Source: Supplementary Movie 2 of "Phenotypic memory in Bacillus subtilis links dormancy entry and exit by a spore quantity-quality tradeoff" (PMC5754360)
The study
The authors film single B. subtilis cells through starvation and later nutrient addition on the same agarose pad, to ask whether a cell's history before it becomes a spore has any bearing on how that spore later responds to nutrients.

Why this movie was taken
It follows the marker strain BIB1126, which carries mCherry under the rapA promoter (PrapA-mCherry; shown red over grey bright-field). RapA is a signalling protein that represses entry into sporulation. Cells grown in rich medium were moved to a starvation pad (SM*); after about 90 h of starvation, L-alanine was added on top of the pad. Arrows added by the authors follow selected cells: yellow for ones that began sporulating early, green for ones that began later. Single panel, wide-field microscope, 36.5 °C, usually one image every 20 min. The printed clock runs from about 4 h to 108 h. Scale bar 5 µm.

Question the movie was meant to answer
How does the reporter signal vary between cells and spores over time, and how does each spore respond to L-alanine?

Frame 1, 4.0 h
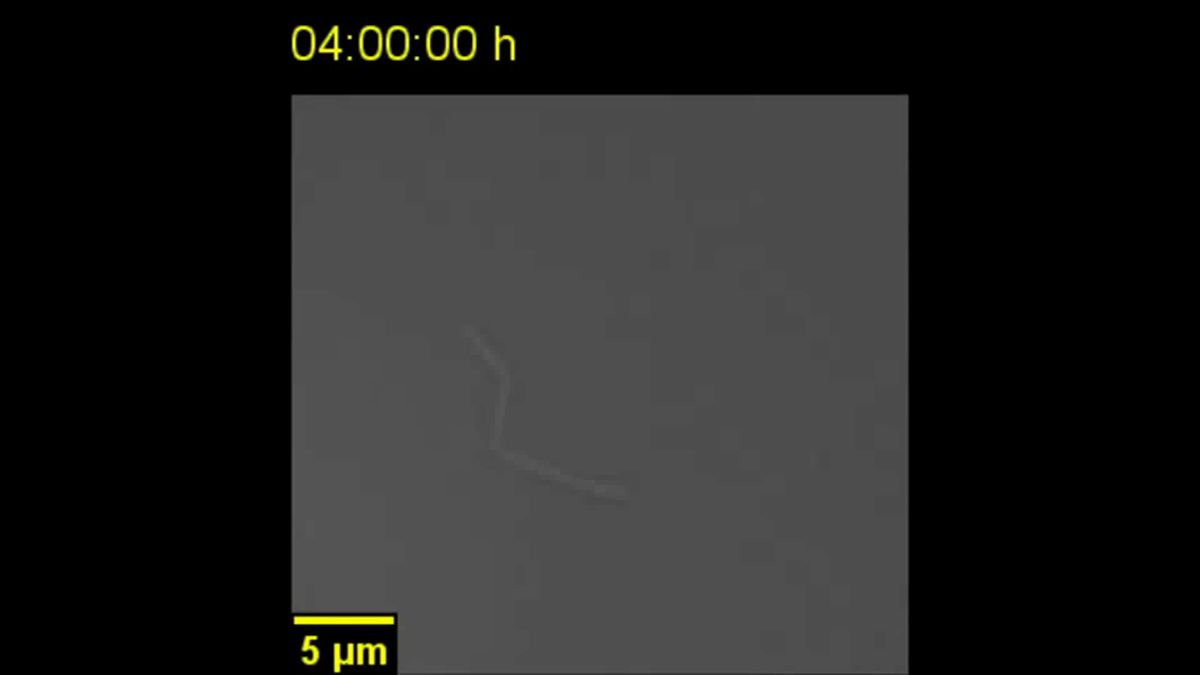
A short chain of vegetative *Bacillus subtilis* cells is adjusting to starvation. Starved cells feed stress signals into a phosphorelay that passes phosphate through Spo0F to Spo0A. Enough Spo0A~P commits a cell to divide asymmetrically, engulf the smaller compartment and build a dormant spore, which the lysing mother cell releases. RapA is a phosphatase that drains Spo0F~P, and the Phr peptide PhrA inhibits it, so cells with high RapA activity should delay the decision. PrapA-mCherry reports rapA promoter activity, not RapA activity itself, and because mCherry is stable, a spore could carry inherited reporter from its mother cell. L-alanine, sensed by the GerA receptor in the spore's inner membrane, will later test whether that history affects germination, the loss of dormancy in which the spore releases its dipicolinic acid, rehydrates and loses its refractility.

At 4 h the cells form one bent filament about 14 µm long, probably several sisters still joined end to end, with the kinks likely marking division sites. No cell contains a bright, refractile forespore, so sporulation has not visibly advanced, although earlier commitment would be invisible here. No mCherry is detectable above background, so rapA expression is low or the protein has not yet accumulated; cell-to-cell differences are not yet apparent.

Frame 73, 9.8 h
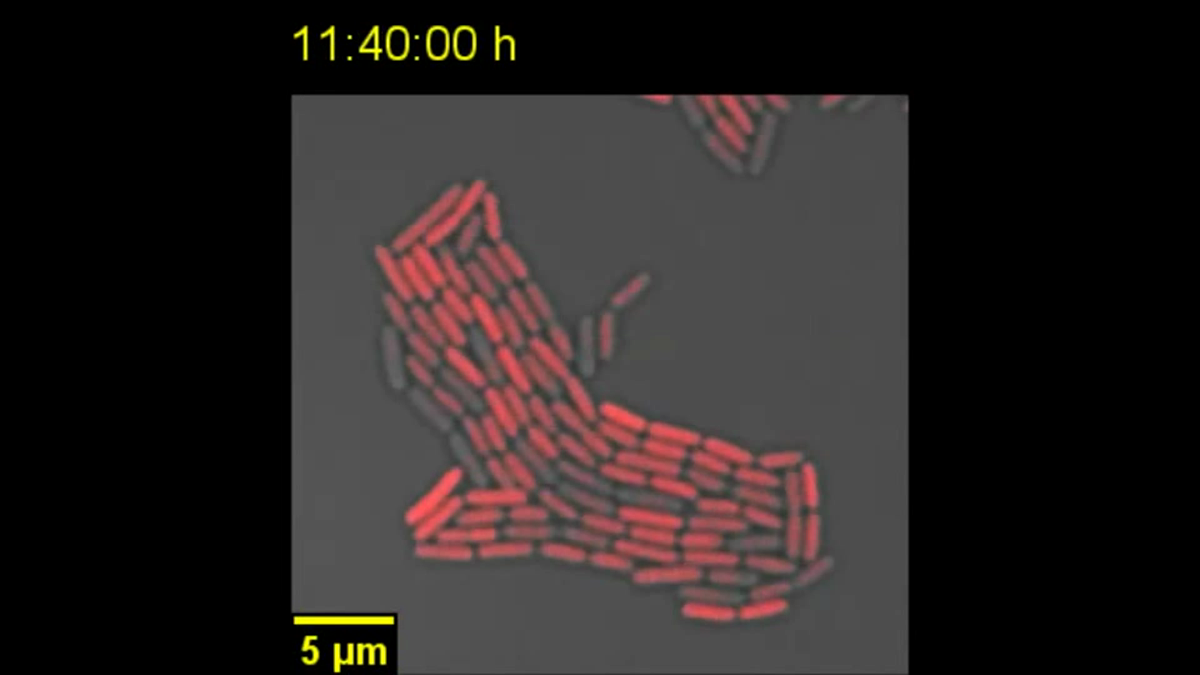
The cells use what nutrients remain to grow through four or five doublings, and a few of them switch on rapA before growth has slowed. By 11:40 on the clock the chain has become a microcolony of roughly a hundred cells. Colony area still rises about 10% in the 20 min after 9:40 but only about 3% in the last 20 min, while cells split into short rods, so division is outrunning growth, typical of nutrient exhaustion. One step, 9:00 to 9:20, adds about half the colony's area at once, so images were probably skipped there and early clock times are approximate.

PrapA-mCherry appears faintly by about 8 h in a few still-elongating cells at one end, is present in much of the colony by 9:40 and rises steeply afterwards as growth slows. rapA is known to respond to glucose starvation and to ComA, activated by the ComX quorum signal; either or both could drive this. Nearly dark cells lie beside bright ones, so shared surroundings alone cannot explain the difference. Bright sister-like neighbours suggest partial inheritance of promoter state or stable mCherry. Low-reporter cells may be freer to sporulate early, but no refractile forespore is visible yet.

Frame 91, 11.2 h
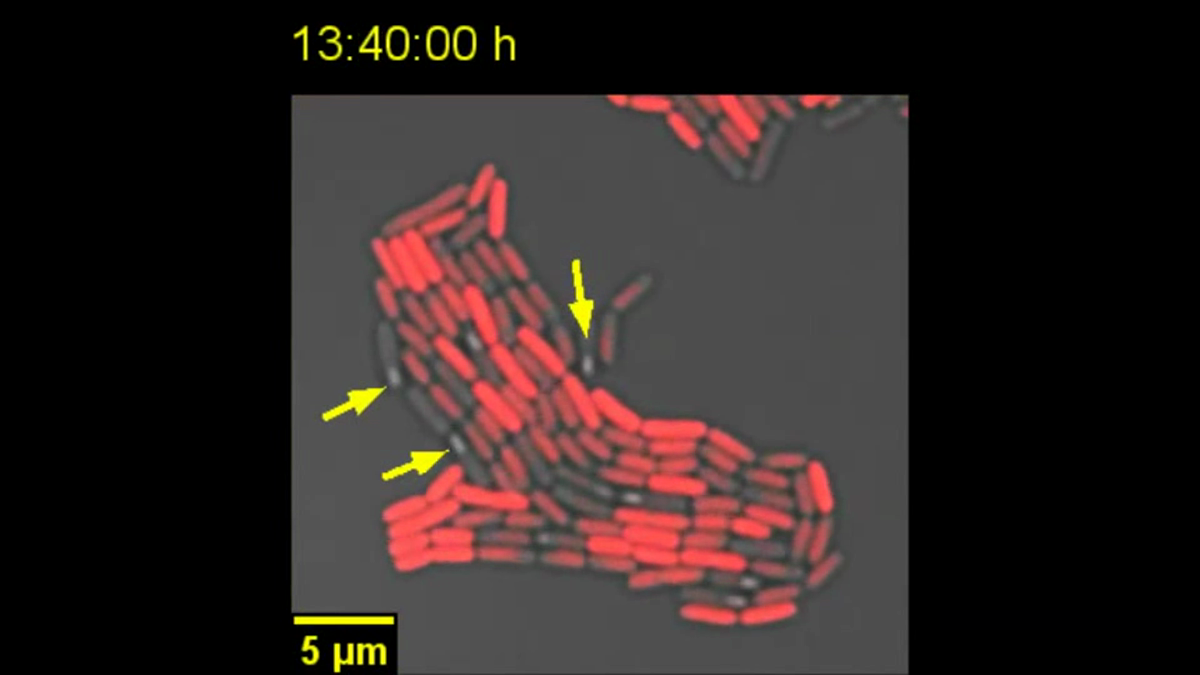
The first committed cells now reveal themselves, and they come from the low-reporter group. From about 13 h on the clock, refractile forespores appear near one pole of several rods, around eight by 13:40, including the three arrowed cells. Nearly all sit in cells with little or no mCherry, as expected if low RapA leaves Spo0F~P free to charge Spo0A. In other work, brightening reflects core dehydration and dipicolinic acid uptake late in forespore maturation, hours after asymmetric division. These cells therefore probably committed around or before the reporter's rise, when my earlier note could see no forespores. Low mCherry could also be partly a consequence, since Spo0A~P is reported to repress rapA.

Meanwhile high-reporter cells brighten further and some lengthen, fanning outward at the colony's lower corner, so they are still growing, consistent with delayed sporulation; their apparent widening may be partly fluorescence glare. The correlation is clear, but rapA's causal role remains untested here.

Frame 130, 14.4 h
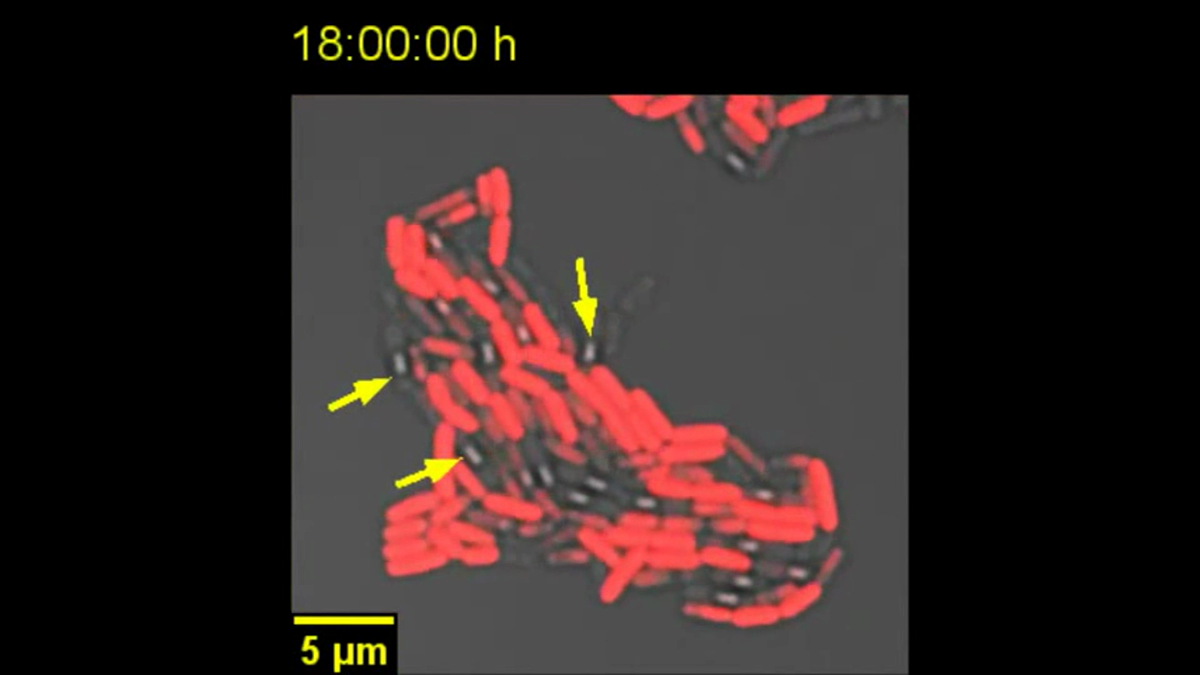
The starved microcolony splits into three fates. Low-reporter cells keep sporulating: the arrowed forespores sharpen into bright, dark-rimmed bodies, consistent with coat assembly and core dehydration, and by 18:00 roughly fifteen to twenty are visible, most with little mCherry. High-reporter cells resume or continue growth, lengthening, dividing along the lower edge and staying bright despite dilution, so rapA expression must continue; glare exaggerates their width.

Many intermediate cells instead shrink and fade. The small side branch beside the upper arrow loses mCherry and becomes ghost-like by about 17:20. Non-growing cells cannot dilute a stable protein, so lysis or leakage is likelier than promoter shut-off. Dying siblings probably feed the growing cells, which would explain growth with little colony expansion. Cannibalism toxins (SKF, SDP) from Spo0A-active cells could contribute, as could plain autolysis.

My earlier two-way reading was too simple: modest reporter does not guarantee sporulation.

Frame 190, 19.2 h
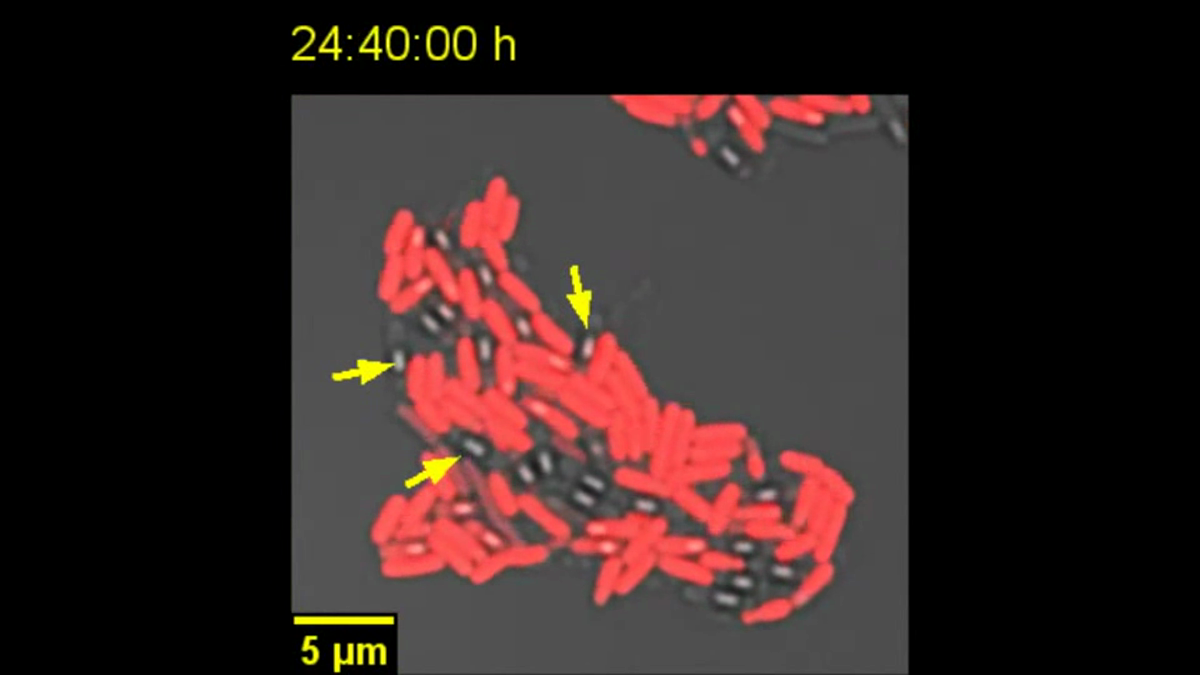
A second wave of sporulation now begins among the high-reporter cells, so strong rapA expression goes with delay rather than permanent exclusion. Refractile forespores first show inside mCherry-bright rods at the lower left at about 21:00 on the clock, roughly eight hours after the first wave, sharpen by 22:20, and by 24:40 there are several more along the lower edge and centre. PhrA accumulation, renewed starvation or reduced rapA transcription could each have restored phosphate flow to Spo0A; stable mCherry cannot show whether the promoter is still on. These late forespores look tinted, as expected if they captured mCherry at septation, but overlying mother-cell signal prevents certainty.

Before this, high-reporter cells kept elongating and dividing, packing the interior as most dim, shrunken siblings disappeared, consistent with growth on lysate. One dim cell below the lower arrow instead lengthens into a thin filament, so low reporter does not dictate one fate. The arrowed early spores stay refractile and nearly mCherry-free while their mother cells fade, probably lysing.

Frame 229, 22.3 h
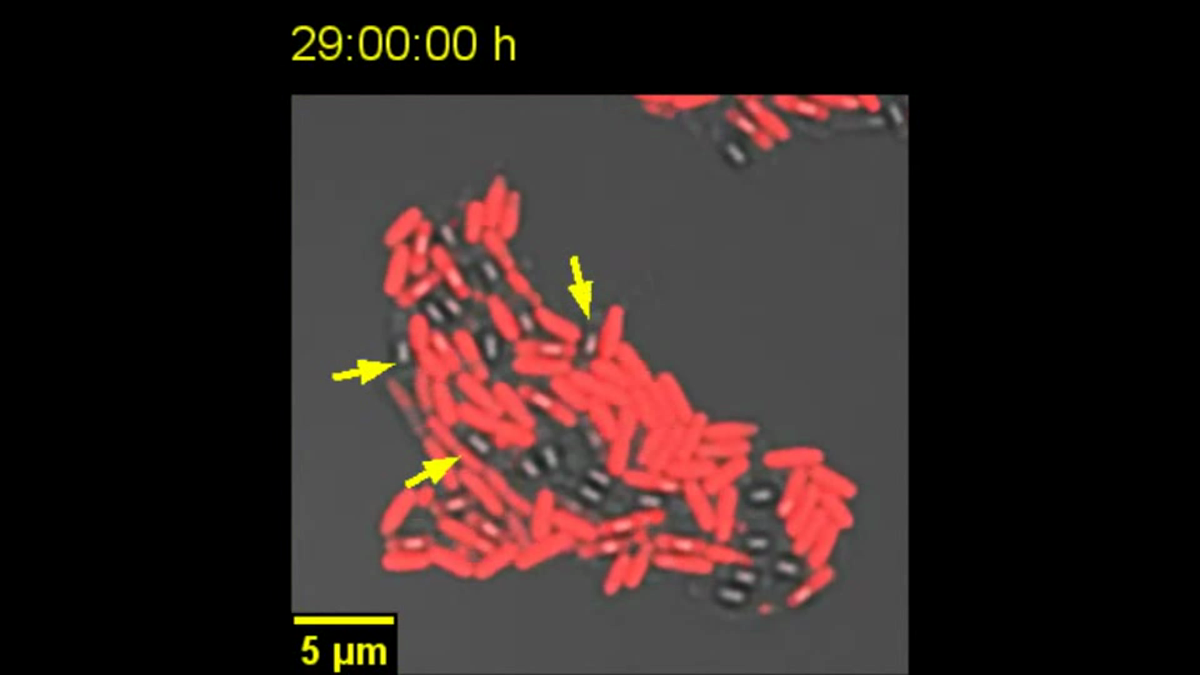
The colony now sporulates, grows and dies at the same time, so cells are responding to a patchy, scavenged food supply rather than to one shared starvation signal. The second wave advances: late forespores sharpen inside mCherry-bright rods along the lower edge and centre, and more appear in the upper lobe and at the lower right tip. Their mother cells remain intact and bright, as expected before lysis.

The thin, dim cells below the lower arrow gain mCherry from about 26 h on the clock and resolve into shorter rods, so my earlier reading of them as simply low-reporter was premature. Rising signal during growth requires fresh synthesis, so the rapA promoter can be switched on late.

A bright rod at the lower right tip collapses to a speck by about 26 h, probably by lysis, and may feed neighbours. Many bright rods still divide, but the outline scarcely expands. The arrowed early spores stay refractile and dormant; the upper one carries a faint tint, possibly trapped mCherry or neighbouring glare.

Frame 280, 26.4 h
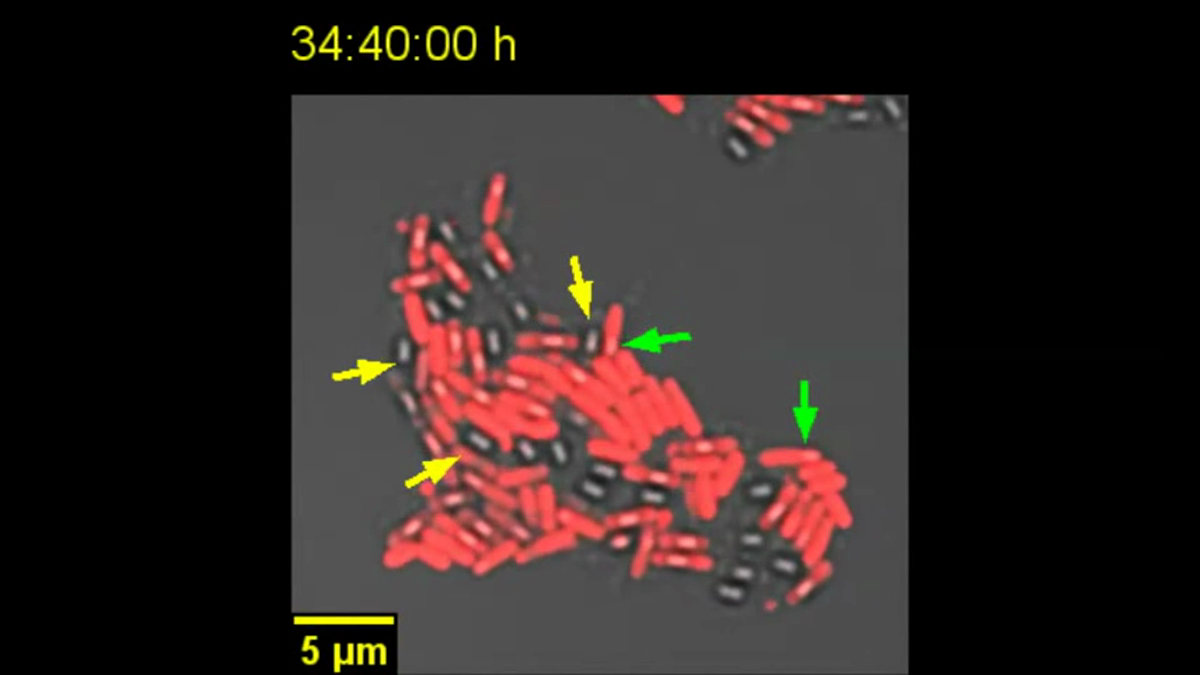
The high-reporter population is now thinning: many cells lyse while others turn into spores. Most bright rods without forespores vanish from the upper lobe by about 32:00 on the clock, and by then a gap opens beside the central block, so high rapA expression does not protect cells from death. Surviving rods in the upper lobe and centre-left carry forespores. Lysate may still feed some cells, but net growth has probably ended.

Along the lower edge, one second-wave mother cell disappears, leaving a compact refractile body that stays tinted. With less overlying signal, this strengthens the idea that late spores trap mCherry, unlike the nearly colourless early ones. A thin, dim cell between the two left-hand early spores also gains a forespore, so late sporulation does not require strong reporter.

The two newly arrowed late cells remain bright, without a clear forespore. The upper one swings outward into the place of a neighbour that shrank and disappeared, so it is a different cell. The early spores remain dormant.

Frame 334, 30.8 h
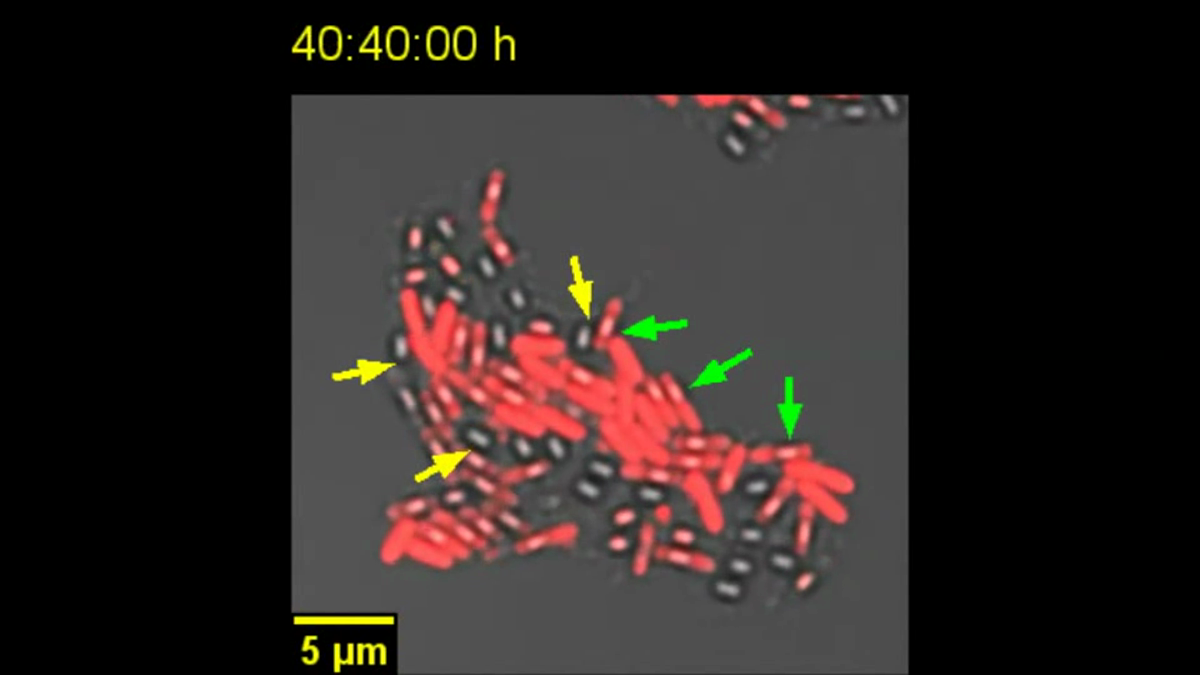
Late sporulation now delivers free spores that keep their mother cell's mCherry. In the upper lobe, next to the upper early spore and along the lower edge, mother cells lyse and leave compact, refractile spores that remain tinted, while first-wave spores stay nearly colourless. Because the tint survives loss of the mother cytoplasm, it probably lies inside the spore, captured at septation or made soon after, although residue on the coat is not excluded. Spores thus carry a trace of when and in what state they formed; whether this affects their response to L-alanine is untested.

More high-reporter cells commit, each on its own schedule: the right-hand arrowed cell shows a forespore by about 36:00 on the clock, the upper one by 36:40 and the middle one by about 38:00. Several bright rods without forespores vanish at the right tip and lower centre, probably by lysis. A few bright survivors lengthen, so growth has not wholly stopped, as I had suggested. Arrowed early spores remain dormant.

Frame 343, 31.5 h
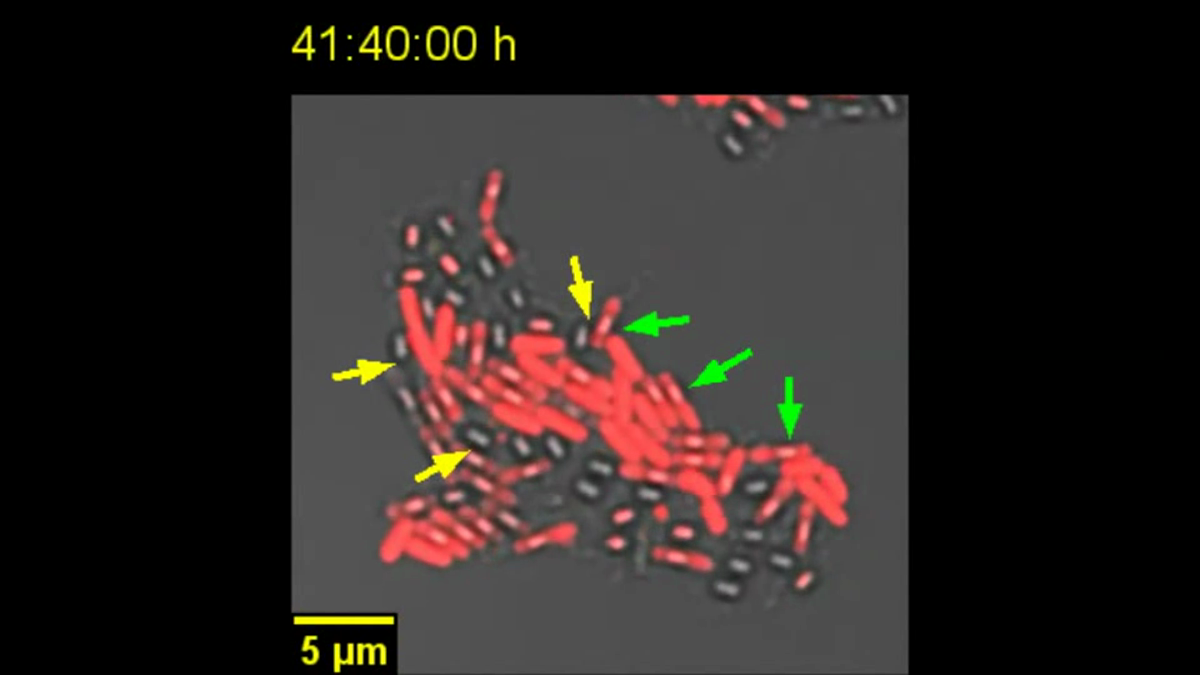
Surviving cells are still taking opposite routes over this hour, and one death shows how abruptly the reporter can be lost. A mCherry-bearing rod among the lower-centre spores goes dark within 20 minutes, by 41:00 on the clock, leaving a pale, rod-shaped ghost that persists. Promoter shut-off cannot clear a stable protein that fast, so its membrane probably ruptured and the cytoplasm leaked while much of the wall remained. No refractile spore is left behind, so it died without completing one.

In the upper lobe, by contrast, a mother cell disappears around 41:20 and leaves a compact, tinted spore, as expected from programmed mother-cell lysis after spore maturation.

Bright rods at the right tip and lower centre become kinked, probably as daughters hinge apart after septation, so some high-reporter cells are still dividing. The late arrowed cells keep their forespores inside intact mother cells, and the early spores stay refractile and dormant.

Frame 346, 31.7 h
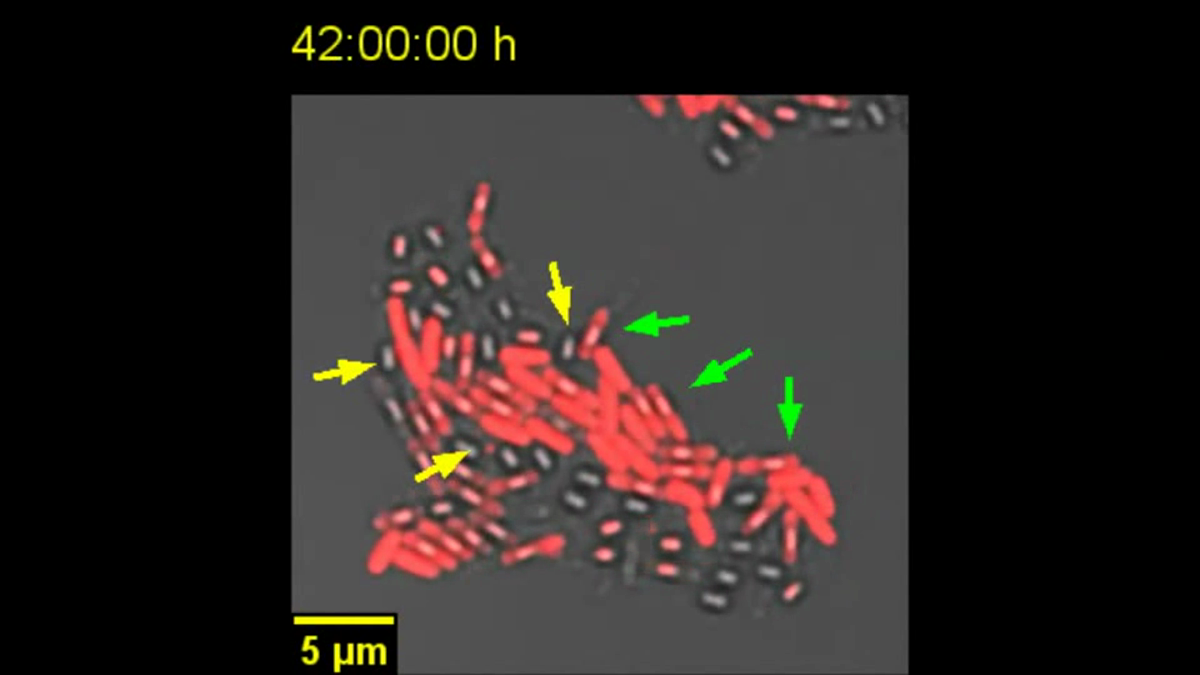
A late-sporulating mother cell along the lower centre lyses within this single 20-minute interval and releases its spore. At 41:40 mCherry filled both ends of the rod around the forespore. By 42:00 both ends are gone, and a compact, refractile spore remains, still tinted. In other work, sporulation-specific autolysins such as CwlC and CwlH, with LytC, cut the mother-cell wall at this stage. The mother cytoplasm loses its reporter while the spore keeps it, which further supports mCherry being held within the spore layers, though a coat-bound residue remains possible.

Just above it, a small, round mCherry-bearing body dims to a faint speck and leaves no spore. It was probably a collapsed cell remnant whose membrane finally ruptured.

Elsewhere the mix of fates holds: the late arrowed cells keep their forespores inside intact mother cells, and the early arrowed spores remain refractile and nearly colourless. The whole-field shift is stage drift, not cell movement.

